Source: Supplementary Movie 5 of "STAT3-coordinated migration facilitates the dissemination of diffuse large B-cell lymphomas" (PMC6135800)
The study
The authors film human lymphoma cell lines in 3D collagen gels, follow tumour spread in mice and examine patient samples, and test what STAT3 signalling, Rho-family signalling and microtubules do in the movement of these cells.

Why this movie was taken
It is part of the tests of microtubule drugs. All three panels show SU-DHL-5 cells, a human diffuse large B-cell lymphoma line, suspended in 3D collagen gel (1.5 mg/ml). Left: DMSO (control). Middle: NOC (nocodazole, 3.3 µM), which disrupts microtubules. Right: Taxol (2 µM), which stabilises microtubules. According to the methods, inhibitors were added 1 h before tracking. The view is greyscale transmitted light (it looks like phase contrast), with no fluorescent marker; grey levels do not report any molecule. The gel has depth, so cells can be out of focus or move vertically. According to the methods, images were taken every 5 min for 6 h; the printed clock runs from 00:00 to 06:00 (h:min). Scale bar 50 µm.

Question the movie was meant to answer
Does disrupting or stabilising microtubules change how these cells move in collagen, compared with the control, and if so, how?

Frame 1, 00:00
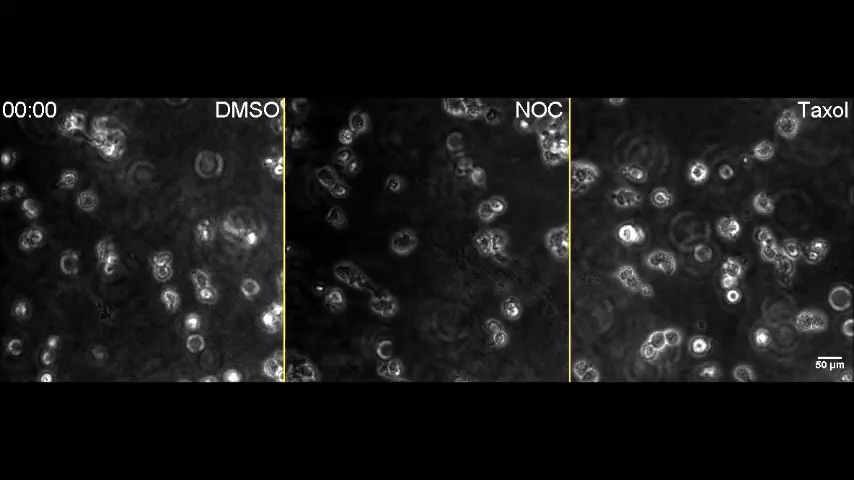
These are lymphoma B cells suspended in a collagen mesh, where a cell must push and squeeze through fibres rather than crawl on a flat surface. Lymphoid cells in such gels typically move in an amoeboid way: a contractile actin-myosin cortex under the membrane keeps the cell rounded, and pressure and flow in that cortex drive blebs or blunt protrusions with little need for strong adhesion. Microtubules can tune this machinery. In other cells they hold the Rho activator GEF-H1 inactive, so nocodazole releases it and raises RhoA-ROCK-myosin contractility. Taxol is harder to predict: stabilised microtubules might keep GEF-H1 bound, but paclitaxel released it and caused contraction in other cancer cells (PMC13559774), while in T cells Taxol blocked polarisation and migration (PMC2808253). Either drug could therefore alter speed, shape or direction.

If the clock starts with tracking, the drugs have already acted for about an hour. In all three conditions most cells are compact and rounded, singly or in small groups, with no spread, mesenchymal-looking cells. A few depart from this: an elongated pair in nocodazole, and a bilobed, indented body in Taxol that could be one deformed cell or two touching. Small, very bright round cells could be out of focus, dying or mitotic. One frame cannot reveal migration, so it sets only the starting shapes and positions.

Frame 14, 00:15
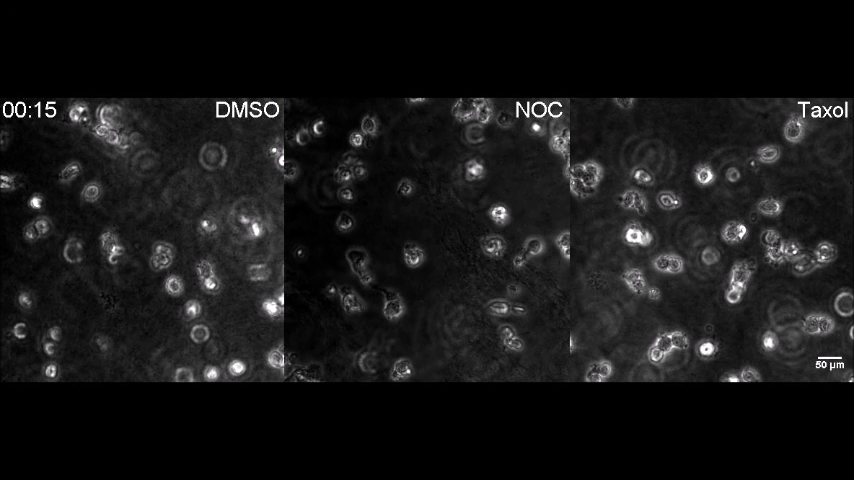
The cells in all three gels are reshaping within minutes, as expected of a soft, actomyosin-driven cortex, but nocodazole cells are already the most mobile. Each gel slides bodily in this quarter hour, by up to about two-thirds of a cell width; with that shared slide removed, about a third of nocodazole bodies are still in place five minutes later, against about three-fifths in DMSO and Taxol. The elongated pair proves to be a large cell joined to a small round body, which a thin dark strand ties to a granular cell; the large cell swings and folds about this anchor. By 00:15 two other cells right of centre are drawn out, one with a rounded body and a narrow, knobbed tail. These shapes would suit a rear that lets go poorly: in T cells nocodazole raises RhoA activity yet prevents a stable rear (PMC2808253). No molecule is reported here.

DMSO cells mostly deform in place: a clefted cell rounds up by 00:05 and a bilobed neighbour becomes broader and lumpy. Taxol cells also remodel their outlines, yet most clusters keep their arrangement, so stabilised microtubules have not frozen the cortex. The indented Taxol body now shows two rounded halves, favouring two touching cells. Fifteen minutes is too short to rank speeds.

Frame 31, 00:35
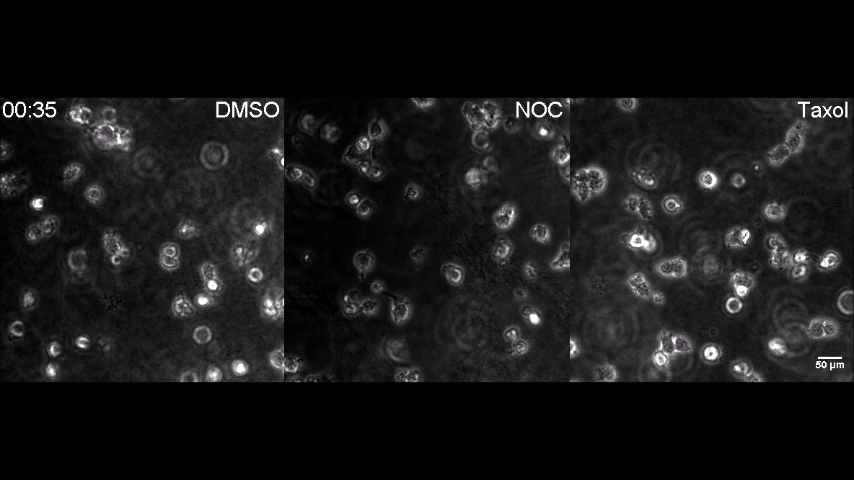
The DMSO cells are now migrating as well. Beside a two-lobed neighbour that hardly shifts, an irregular, lobed cell comes off its contact and moves about one body length to lie next to a bright round cell. A nearby elongated-round pair stays together, so motility varies from cell to cell.

Nocodazole cells still move most, and some leave pieces behind. What appears to be one cell near the centre of its panel is stretched out at 00:30 with a dark knob at its rear, and by 00:35 it is compact again about two body lengths from its start while the knob stays where it was. The tailed cell likewise moves off by 00:25 and its tail knob remains, and by 00:35 the large cell has parted from its small round anchor. Extension followed by retraction fits an amoeboid cycle, but here the rear probably pinches off or tears instead of being fully pulled in. Dendritic cells in nocodazole also lose coherence and fragment in collagen (PMC7265309). Debris uncovered by a departing cell is an alternative.

Taxol cells keep reshaping, and two come into contact to form an elongated pair, but most groups hold their places. Stabilised microtubules may therefore limit net displacement more than deformation.

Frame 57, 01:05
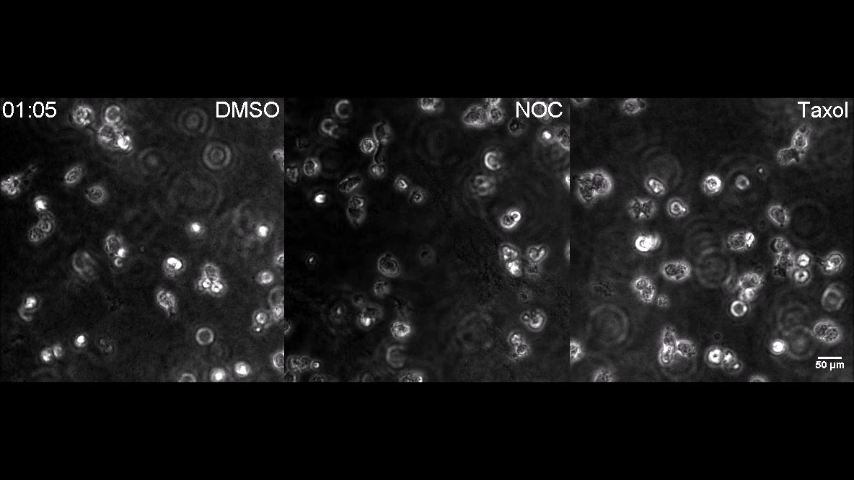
The DMSO cells are clearly migrating, with short runs and brief contacts. One granular control cell approaches a round neighbour, touches it at 00:50 and has left by 01:00, while a bright cell moves about one body length to join a stationary pair as a trio. The two-lobed neighbour sends out a tapered protrusion, then shows one rounded body at 00:50; it was probably two cells, one since displaced or lying above the other. A dark, forked process extends from another stationary control pair by 00:50, so thin strands are not special to nocodazole.

Nocodazole cells regroup so much that several cannot be followed individually: fewer than half of the bodies are still in place five minutes later, against nearly two-thirds in DMSO and three-quarters in Taxol. Drawn-out bodies recur, so protrusion and retraction continue without intact microtubules, while the pieces left behind earlier stay where they were.

Most Taxol cells hold their places. In the high pair, the lower cell stretches until it meets its partner by a narrow end at 01:00 and then thickens again, without either cell leaving. Its cortex evidently still works, so stabilised microtubules probably hinder turning deformation into travel, perhaps through stiffness, poor polarity or altered Rho activity. Adhesion between cells could also hold this pair.

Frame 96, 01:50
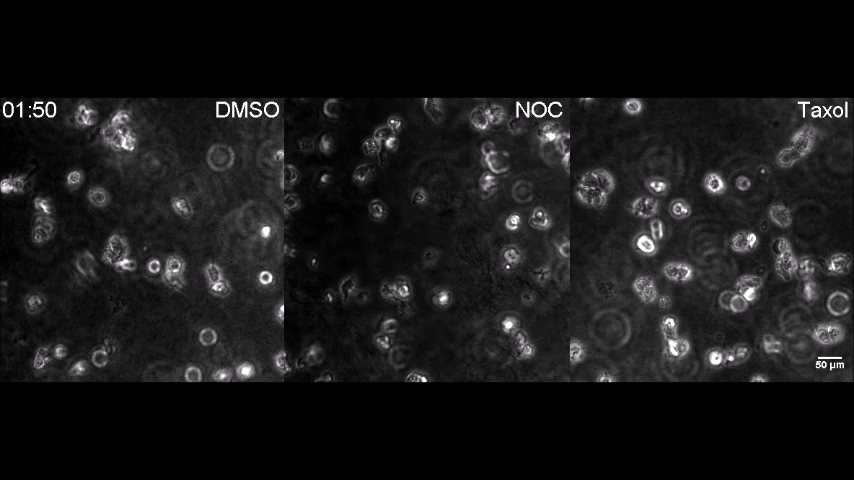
Amoeboid migration continues in both control and nocodazole gels, and the best-followed cells cover similar ground. One compact nocodazole cell, apparently the one that broke free of its small round anchor, glides past the dark remnant left by an earlier cell and ends about three body lengths away by 01:50, moving in much the same direction, so its net heading persists without intact microtubules. Polarity here probably rests mainly on actomyosin, with a contractile rear and cortical flow, and perhaps on paths through the collagen. Another nocodazole cell travels down to a pair that has hardly moved and docks beside it by 01:50. A neighbour reshapes and rounds up almost in place, so even this population is mixed.

In DMSO, a granular cell appears to cross about three body lengths to reach a small group by 01:35, while the trio seen earlier breaks up. Two good runs do not describe the whole field, however: about two-fifths of nocodazole bodies are still in place after five minutes, against two-thirds in DMSO, so the nocodazole population remains the more restless.

Taxol groups still hold their places. The high elongated pair loses its narrow waist and lengthens without departing, again showing deformation without travel.

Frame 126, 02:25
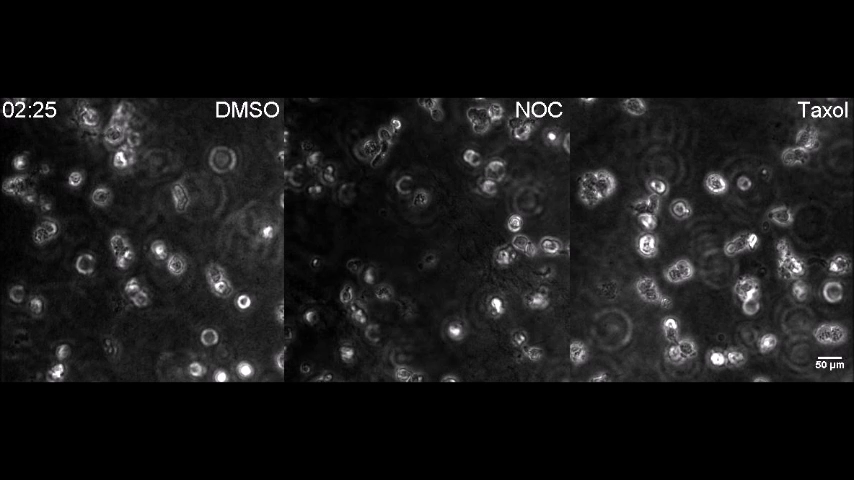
The DMSO cells keep migrating by small shape cycles. The bright round cell at the right edge of this gel becomes oval by 02:00, slides about two body lengths over the interval and is round again at 02:25. Most of its travel comes early, as expected if contraction and cortical flow come in bursts. Another control cell draws out into a narrow, angular body almost in place.

Nocodazole cells still regroup fastest. Beside a figure-eight body that settles by 02:05 and barely moves, neighbours crowd in, spread apart with drawn-out shapes by 02:20 and rearrange again by 02:25. A small object nearby stays still, so this is not drift. Such restlessness fits high RhoA-ROCK contractility, but identities are lost between frames, so I cannot give speeds.

Most Taxol groups hold, and the high pair stays extended until 02:20, then shortens. One round cell, however, leaves its group by 02:05 and drops out of focus by 02:10, yet its blurred outline goes on sliding for one to two body lengths by 02:20. Some Taxol cells can therefore detach and travel, partly through the depth of the gel.

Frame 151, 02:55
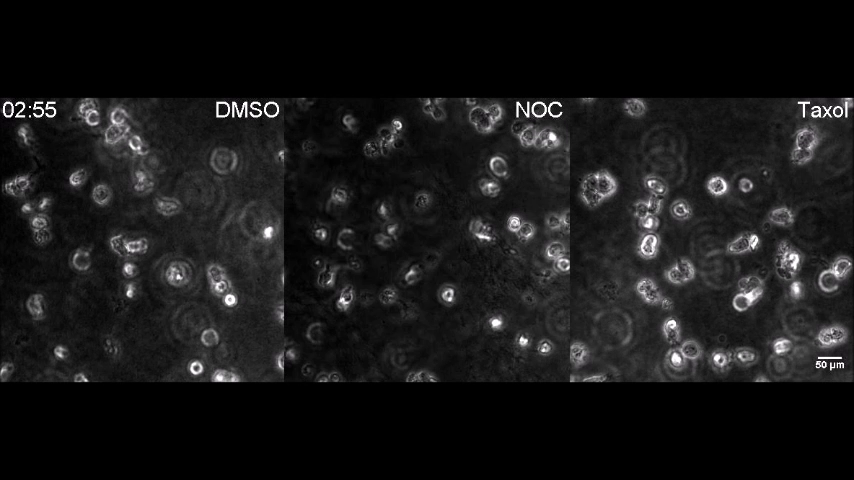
The DMSO cells make slow, directed moves that end in contact. One leaves a neighbour and slides steadily about one body length into another cell, while the bright round cell docks on an elongated group by 02:35 and stays. The angular cell rounds up by 02:45, then lengthens along a new axis by 02:55 with little travel: its cortex has probably contracted and then relaxed at a new site.

Nocodazole cells remain restless. One compact cell seems to advance, drift back and stretch at 02:50, then advance again, so the steady heading I noted at 01:50 is not general. Intact microtubules may help stabilise the front-rear axis, though the fibres could also turn a cell. Two granular cells stay put, ruling out panel drift.

Most Taxol groups still hold. In the high pair, though, only the upper cell keeps its place: its partner, nearly separate at 02:35, draws in against it by 02:40 and then swings beneath it by 02:50, so the cells roll on each other rather than shrinking as one body. Below them, a touching bright pair separates slightly, so local movement persists with stabilised microtubules.

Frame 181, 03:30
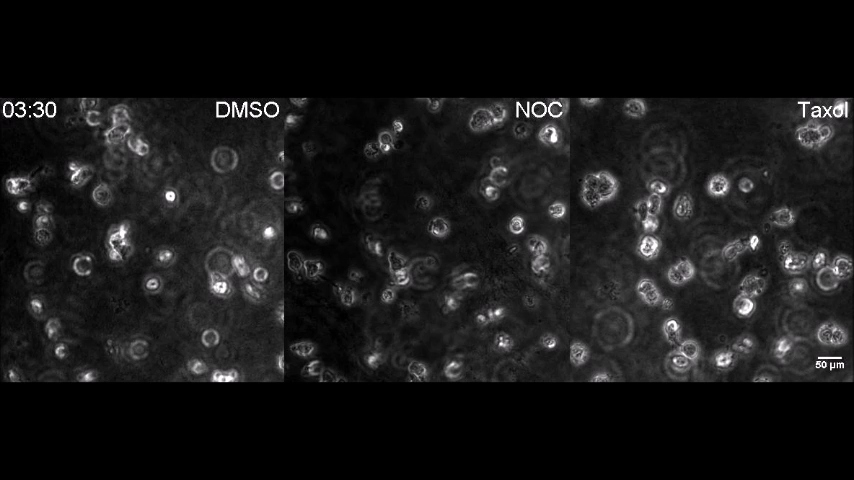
The nocodazole cells keep breaking and remaking contacts, so disrupted microtubules do not stop protrusion, contraction or travel. Near the middle of their gel, separate cells bunch into a chain by 03:05, open into an arc at 03:10, regroup, and end mostly dispersed beside a touching pair. Two granular cells nearby hardly move, again excluding drift. At the left of this gel the rear does not always let go: a cell docked on the stationary figure-eight body trails a thin, beaded process at 03:20, and by 03:30 a cell about two body widths off is tied to the same spot by a straight dark tail. Cortical contraction probably powers the rearrangements, with tail retraction lagging.

DMSO cells also alternate pauses with departures: the bright cell that docked by 02:35 stretches away around 03:10 and is separate by 03:15, so that contact was transient. The angular cell becomes compact and round almost in place.

In Taxol, the high pair overlaps from 03:05 to 03:20, and a lobe then emerges on the far side of the upper cell by 03:25 and still lies there at 03:30. The partner has probably crawled around or over its stationary neighbour, which is travel that the pair's fixed outline hides. A group near the right edge also rearranges, yet most others hold.

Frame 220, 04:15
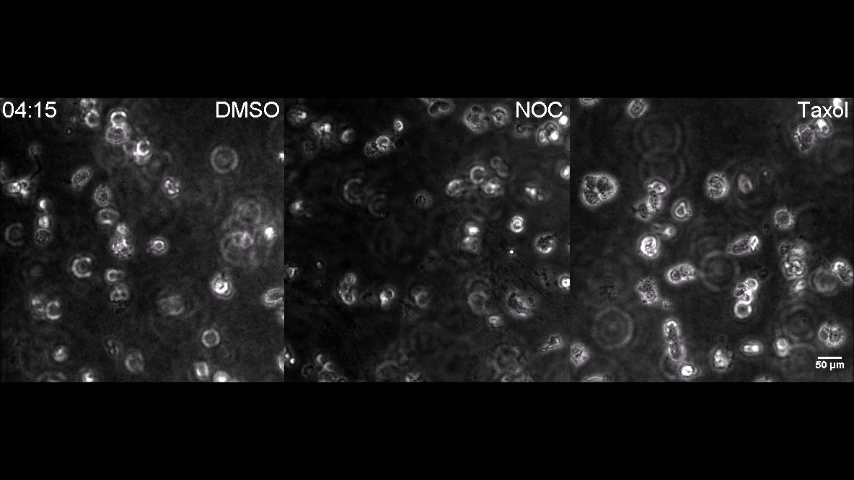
The nocodazole cells now show what a cortex can do without intact microtubules. The tailed cell stays on its long dark tether, which ends in a bright bead beside the stationary figure-eight body, until about 04:00 and is free of it by 04:10. Across the gel another cell becomes drawn out and angular by 03:45, holds several pointed arms until 04:10 and is compact and granular at the same spot by 04:15, most likely the same cell after retracting. In dendritic cells microtubules trigger retraction of losing protrusions through GEF-H1 and RhoA, and nocodazole leaves side arms unretracted (PMC7265309), so tail and arms may both be failures of retraction; collagen pores could also impose the shape. A nearby round cell stays fixed, excluding drift, while a lower neighbour draws out almost in place and the central cells scatter.

DMSO cells also reorganise: the central group becomes a looser column, and a bright cell keeps its position as neighbours disperse.

In Taxol, an elongated cell pulls away from an immobile bright neighbour at 03:35 on a thin dark bridge, recoils against it by 03:55 and stretches out again by 04:15. It is held rather than inert. The right-edge group repacks, yet most others stay, again separating deformation from migration.

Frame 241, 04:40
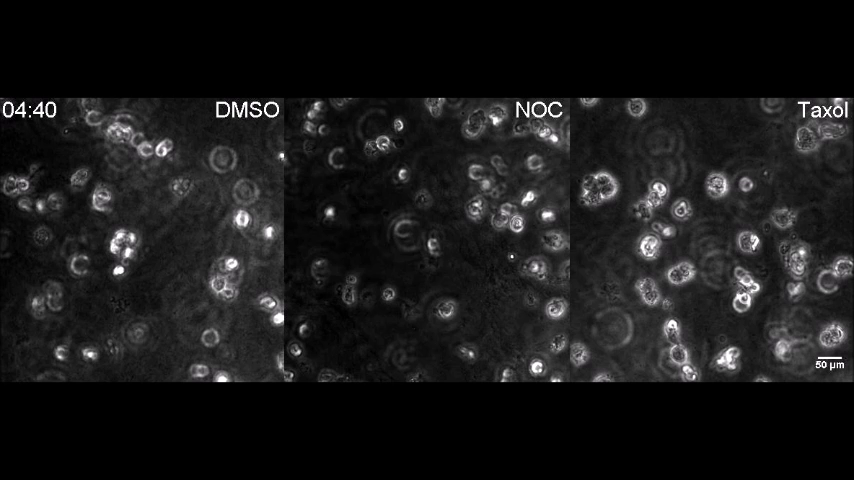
The nocodazole cells again change shape and partners within single five-minute steps, so fast cortical remodelling persists hours after microtubule disruption. At 04:25 one body low in this gel has two bulges joined by a narrow neck, but the shape is gone by 04:30. It was probably a cell squeezing through a collagen pore under actomyosin contraction, although two touching cells are possible. Higher up, a bright cell docks against a fixed round cell by 04:35, and by 04:40 different neighbours seem to flank it. That fixed cell excludes drift.

DMSO cells gather too: the loose central column condenses into a compact cluster, and others collect around a bright cell near the right edge, some probably arriving from another depth.

In Taxol, the body that extended at 04:15 is nearly round by 04:20 and stays so without travelling. Lower down, however, a bright oval cell slides about one body length and joins its neighbour by 04:35. Stabilised microtubules therefore make travel less common without abolishing it; most other Taxol groups hold.

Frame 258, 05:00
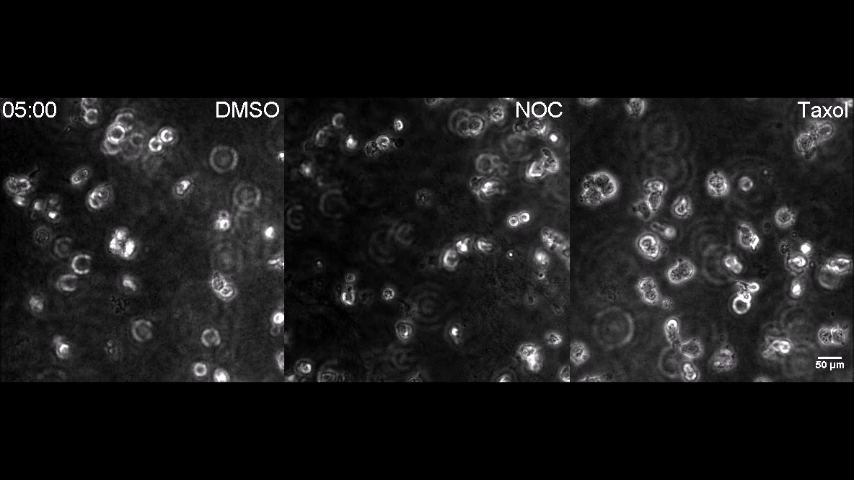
The nocodazole cells remain the quickest to dissolve and rebuild contacts, so five hours in, protrusion and contraction still work with microtubules disrupted. The right-hand trio breaks up, and by 05:00 three different bodies form an arc where the gel was empty at 04:40. A small bright object beside them stays put, excluding drift, but neighbours change so much at each step that some probably arrived from another depth. Two small round bodies sit neatly together at 05:00. They resemble daughters, but they occupy the spot of the round cell that stayed fixed through the previous interval, and both are present by 04:45 while other cells crowd against that spot. A body newly docked on it, or two stacked bodies tipped apart, is likelier than a division, because nocodazole normally blocks mitosis; the crowding hides the step itself.

In DMSO, the gathering near the right edge thins to a pair after its bright member leaves by 04:45, while the central cluster stays compact; contacts again differ in lifetime.

Most Taxol groups hold. In one central chain, however, the upper body becomes separate at 04:45 while the lower cells stay joined, and it has edged about half a body length further by 05:00. A right-side column reshuffles locally. Stabilised microtubules still permit detachment, but little sustained travel follows.

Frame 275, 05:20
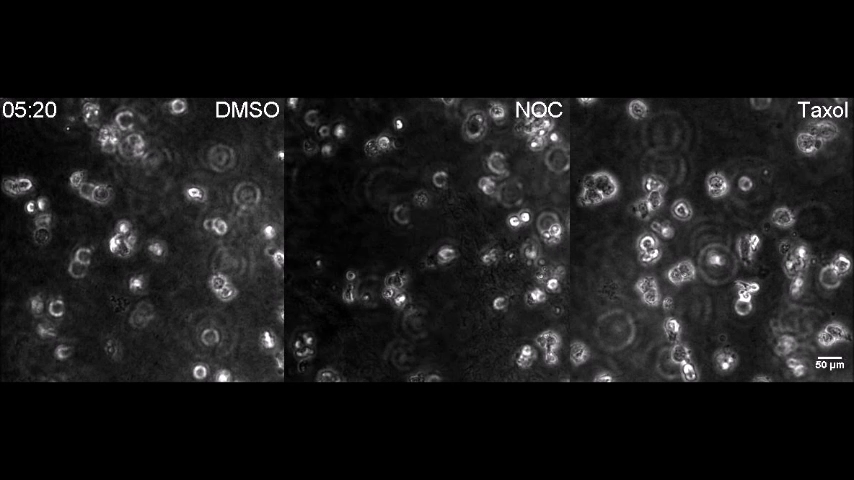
The nocodazole cells can still travel persistently with microtubules disrupted. What appears to be one cell enters low in the gel and advances at every step toward the right-hand group, covering several body lengths on nearly the same heading by 05:20. A contractile rear and cortical actin flow could sustain this, perhaps guided by collagen, so the reversals at 02:55 probably reflect mixed behaviour. Above it, the arc compacts by 05:05, separates by 05:10 and disperses, leaving one elongated body. The small round pair neither spreads nor moves, so it gives no sign of fresh daughters and suggests poorly motile cells.

In DMSO, the central cluster extends sideways by 05:10 and a cell lies apart from it by 05:20, while two nearby round cells join: the same make-and-break cycle, more slowly.

Most Taxol groups hold, but one oval central cell slides about a body length and ends blurred by rings, so it probably also moved in depth. Stabilised microtubules make departure uncommon here, not impossible.

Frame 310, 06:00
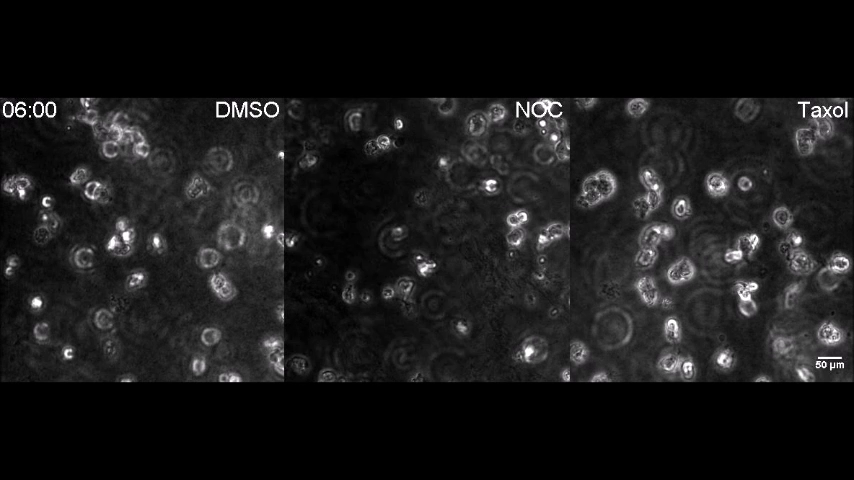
Nocodazole cells are still reshaping and dispersing at six hours, so their cortical machinery has not run down without microtubules. The right-hand gathering thins out, partly perhaps by cells changing depth, while the small round pair stays joined and unmoved as a neighbour settles against it by 05:45. A nearby round cell at 05:50 is replaced almost in place by several bright lobes at 05:55 and 06:00; these are blunt, more like blebs or touching cells than the pointed arms seen earlier.

In DMSO, a round cell meets a stationary granular pair around 05:45 and has edged off by 06:00, while cells near the top bunch together.

The central Taxol cell that blurred earlier returns to focus and docks on an angular neighbour about a body length away. A lower chain loosens, but most groups hold. In this last interval about a third of nocodazole bodies, half of the control bodies and two-thirds of the Taxol bodies are still in place five minutes later. Stabilised microtubules thus restrict travel more than deformation, probably by impairing polarity or release from neighbours, whereas disruption spares migration and favours restless regrouping. Movement in depth and lost identities still prevent single-cell speeds.

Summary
SU-DHL-5 lymphoma cells move through collagen as compact, deformable bodies. An actomyosin cortex probably pushes out a front and contracts the rear, although no molecule is labelled. Control cells alternate pauses, short runs and transient contacts. One bright cell slides early in 01:50–02:25, docks by 02:35 and leaves by 03:15, and a central column condenses by 04:40. With nocodazole, cells stretch, retract and swap partners throughout. Paths range from reversals before 02:55 to a persistent run ending at 05:20, so travel continues under microtubule disruption. Some rears let go poorly: two cells leave dark knobs behind by 00:35, and one stays tied by a long tail from 03:30 to about 04:00. With Taxol, cells keep reshaping but most groups hold. A few travel: one detaches and slides out of focus at 02:05–02:20, and in the high pair one member probably crawls around its stationary partner by 03:30. Another stretches from an immobile neighbour and recoils by 03:55. Stabilised microtubules therefore seem to hinder travel more than deformation, perhaps through weaker polarity, altered RhoA-ROCK activity or poor detachment.

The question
The movie gives a graded answer. With gel drift removed, about 72% of Taxol bodies, 56% of control bodies and 33% of nocodazole bodies are still in place five minutes later, and this order holds in every interval. The similarity of each field to itself after 30 minutes is 0.87, 0.59 and 0.40. Two control fields of the same line in a companion film give 0.59 and 0.60, and a third, filmed larger, gives 0.45. Taxol therefore lies well outside the control spread, whereas nocodazole lies only just outside it. Taxol reduces net movement; nocodazole preserves it and makes the cells more restless. This matches T cells, where Taxol stopped polarisation and migration while nocodazole left speed much the same but caused frequent turning (PMC2808253). Restlessness is not speed: the best-followed nocodazole and control cells covered similar ground by 01:50. Lost identities, movement in depth, one field per condition and no frames before the drugs prevent a firm speed ranking. By the printed bar the cells look over 30 µm wide with their halos, so distances are safer in body lengths.

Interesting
First, nocodazole cells may fail to retract. Besides the knobs and the tail, one cell held pointed arms from 03:45 to 04:10. In dendritic cells microtubules trigger withdrawal of losing protrusions (PMC7265309). Confidence is moderate for the pattern and low for a drug effect: a control pair also keeps a long forked process, and debris or collagen pores could contribute. Test with LifeAct and a membrane label in 3D, counting arms, tails and shed pieces per cell with and without GEF-H1 depletion.

Second, Taxol cells deform without much travel, but they are not frozen. In the companion film the ROCK inhibitor H1152 leaves a field almost unchanged after 30 minutes (0.96), so Taxol cells probably keep some contractility. I am confident of the pattern, not of its cause: poor polarity, stiffness or failure to detach. Test by tracking isolated cells with a RhoA biosensor and labelled myosin, then activating RhoA in Taxol.

Third, nocodazole cells differ greatly. One round body stays fixed, with an unchanged interior, from about 01:40 to 04:35, and a small round pair occupies its place from 04:45 to 06:00, while neighbours travel. This could reflect mitotic arrest, death or local collagen. I am confident of the difference, not of the reason. Test with cell-cycle and viability reporters plus collagen reflection imaging.

